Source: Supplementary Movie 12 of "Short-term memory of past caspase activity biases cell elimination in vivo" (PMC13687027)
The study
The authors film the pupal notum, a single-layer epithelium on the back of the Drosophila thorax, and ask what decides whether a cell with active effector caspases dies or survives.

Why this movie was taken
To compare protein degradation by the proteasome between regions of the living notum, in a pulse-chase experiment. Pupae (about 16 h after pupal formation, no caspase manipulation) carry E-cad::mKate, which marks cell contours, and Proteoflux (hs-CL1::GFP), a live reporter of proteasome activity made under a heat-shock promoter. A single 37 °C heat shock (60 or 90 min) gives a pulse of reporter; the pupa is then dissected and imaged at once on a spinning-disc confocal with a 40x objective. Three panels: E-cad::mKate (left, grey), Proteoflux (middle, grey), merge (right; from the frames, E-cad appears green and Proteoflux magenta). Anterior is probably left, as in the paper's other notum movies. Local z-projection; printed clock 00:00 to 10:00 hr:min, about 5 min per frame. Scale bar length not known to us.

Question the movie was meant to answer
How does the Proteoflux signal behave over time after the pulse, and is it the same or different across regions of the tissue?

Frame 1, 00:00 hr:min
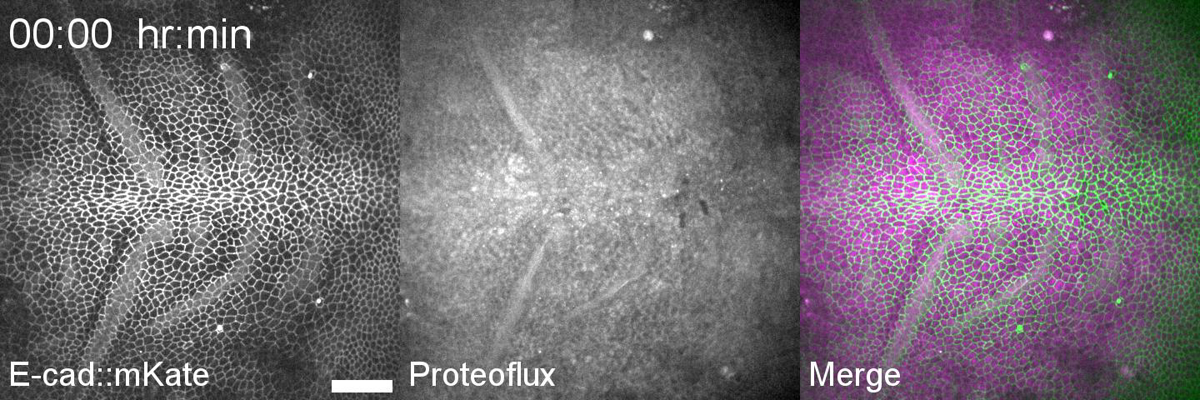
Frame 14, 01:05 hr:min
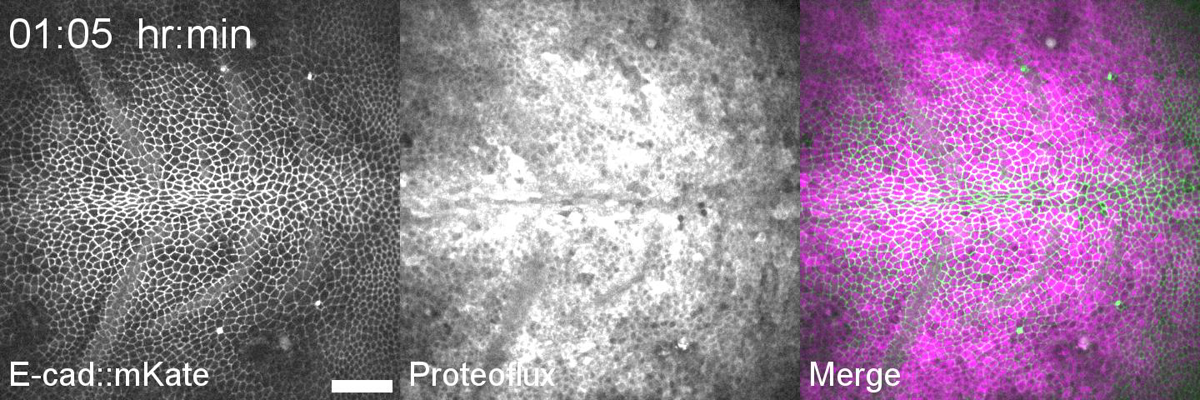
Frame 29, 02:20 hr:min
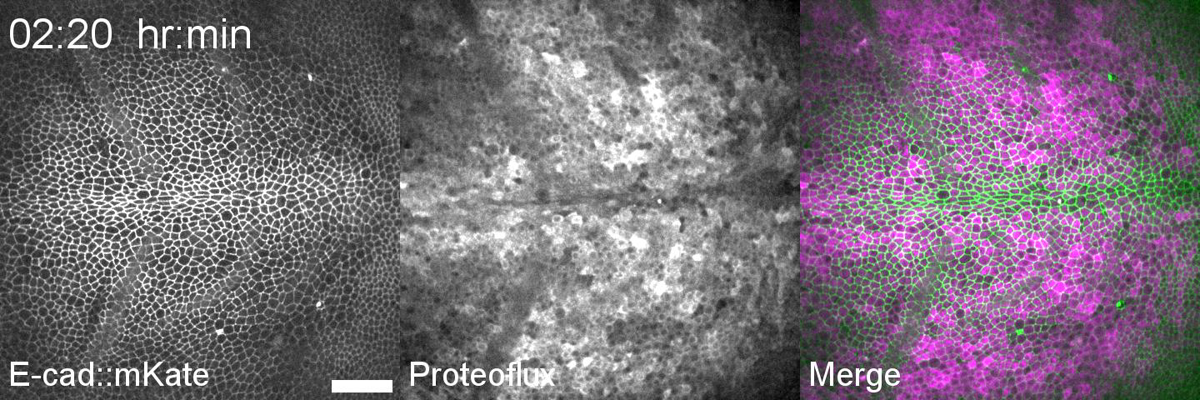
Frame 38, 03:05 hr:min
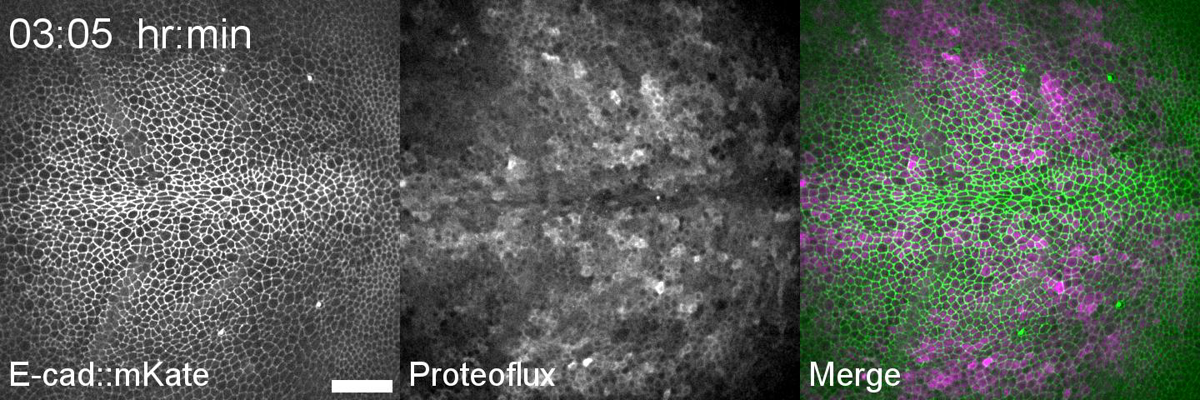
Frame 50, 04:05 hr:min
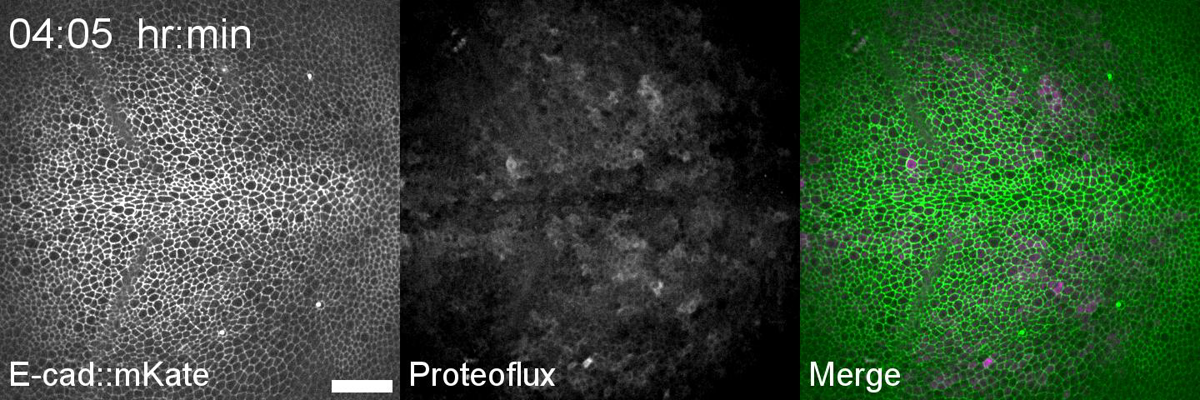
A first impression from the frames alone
The midline lead in reporter loss is made early and then nearly stops growing, which a constant higher degradation rate does not predict. Seen: midline Proteoflux starts at least as bright as its flanks, peaks 10 to 25 min earlier and loses a larger fraction until about 02:20. After that, fractional losses converge, especially posteriorly. Inference: a lastingly higher proteasome rate should keep the midline decay steeper for as long as signal stays above background. An early, transient lead fits an earlier end of synthesis (shorter-lived heat-shock mRNA, or translation arrested sooner), or a proteasome difference confined to recovery from the heat shock. This matters because a pulse-chase difference is easily read as a steady regional difference in proteasome activity.

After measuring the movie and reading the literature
Midline reporter drops early; later lead is uncertain
In one filmed fly pupa, a degradable green reporter made by a heat pulse stops rising and falls sooner along the thorax midline than beside it during the first two and a half hours, and whether the gap then stops growing, and why, cannot be settled from this movie.

First, what cannot be settled: there is one Proteoflux movie, of one pupa, with clipped display and unknown background. No stable GFP, mRNA, translation-block or inhibitor control exists, so the cause is untested.

The paper uses a heat-shock pulse of CL1::GFP to compare protein degradation across the notum and concludes there is no pattern, especially posteriorly. In this pupa there is an early midline difference. Relative to its flanks the midline rises less, peaks 10-30 min sooner, and loses brightness through about frame 29 in 3 of 3 thirds of the body axis, after tissue tracking. Only the 2 midline strips of 20 fall strongly in both early windows. Cell-scale structure, less sensitive to haze, falls too, in 2 of 3 thirds, not clearly in the anterior. The posterior midline also starts dimmer, against the reader's description.

Whether the lead then stops is less certain. For: with a modest assumed black level the log ratio changes little after frame 29; midline and flank follow a near-straight line in 2 of 3 thirds; pooled structure is flat from frame 33, about 02:40. Against: with display zero as background the central midline stays 1.2-1.5 times steeper; anterior and central tracked ratios still drift down; posterior structure keeps falling, 0.75 to 0.55, though its mean ratio rises.

The reader is right that this is not a clean chase: signal rises for about an hour. But lasting faster degradation can also give an early lead followed by near-parallel decay, if slow mRNA loss sets the tail. Simulation shows it. In the central third, different-degradation and different-synthesis models fit equally well and beat identical rates; in the posterior neither clearly does.

Optics remain a strong rival. Early frames are hazy, dark spots read about half of surroundings, late midline minima come down to similar ratios, and Diap1::mScarlet also shows a dark midline. If the late midline is mostly neighbours' light, parallel decay is expected trivially.

The midline is distinct in other movies: JNK reporter and GstD-GFP concentrate there. That makes a local difference in heat-shock recovery plausible, no more.

Supplementary Fig. 5D shows the darker midline without comment or measurement. The nearest cautions are known: pulse length biases decay (PMC4868333) and heat-shock promoters are problematic (PMC12193387). What is left as new is the early midline drop in this one pupa.

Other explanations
1. Optics and geometry (groove, z-projection, clearing out-of-focus light), about 27%. For: early frames are hazy and muscle-like bars turn from bright to dark; dark spots read about half of surroundings, and late midline minima reach similar or lower ratios, so the late midline may be largely neighbours' light, which would itself make decay look parallel; Diap1::mScarlet also has a dark midline. Against: frame 14-29 ridge follows the midline, not the bars; central structure ratio falls from 1.23 to 0.67 between frames 17 and 33.

2. Steady faster decay with synthesis already over, about 10%. For: black level 0 keeps the central midline 1.2-1.5 times steeper; posterior structure ratio keeps falling to 0.55; anterior and central ratios still drift down. Against: near-straight plot in 2 of 3 thirds; posterior mean ratio rises; pooled structure flat after frame 33.

3. Proteasome difference limited to heat-shock recovery, about 3%: no test possible.

4. Saturation, drift, cell movement as sole cause: unlikely. Low percentiles and tracked tissue agree, and heavier clipping of the upper central flank would hide rather than create the peak lead. Bleaching was not measured.

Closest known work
Nearest, opened: PMC13687027 (source): same data, concludes no pattern. Left as new: an early midline-specific drop in one of its own pupae, not mentioned.
Opened: PMC4868333: pulse length alters apparent decay, so half-times read from curves mislead; same caution, theory only, no tissue regions.
Opened: PMC12193387: adult Drosophila eGFP half-life differs by tissue, and heat-shock promoters are called problematic; no notum or CL1 pulse.
Opened: PMC8675655: proteotoxic stress in Drosophila; my word search found no ProteoFLUX or CL1 passage.
Abstracts only: PMC9898758 (GFP-CL1 and SUMO1 in yeast quality control) and PMC4264638 (GFP-Cl1 degraded by autophagy in Podospora), so CL1-GFP loss need not report proteasome rate alone.
Reference 68, the Proteoflux source, was not reached.

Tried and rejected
Raw log slopes: not decisive, verdict flips with black level. Exponential-plus-offset fits: offsets differ by region. Drift: tracked, excluded as sole cause. Other strips as mimics: none of the strips away from the midline. Haze subtraction from reporter-free holes: not made; only one hole passed the automatic mask and it filled late. Kinetic fits: cannot choose synthesis or degradation. Diap1::mScarlet as optical control: dark midline, but its expression may be low there.

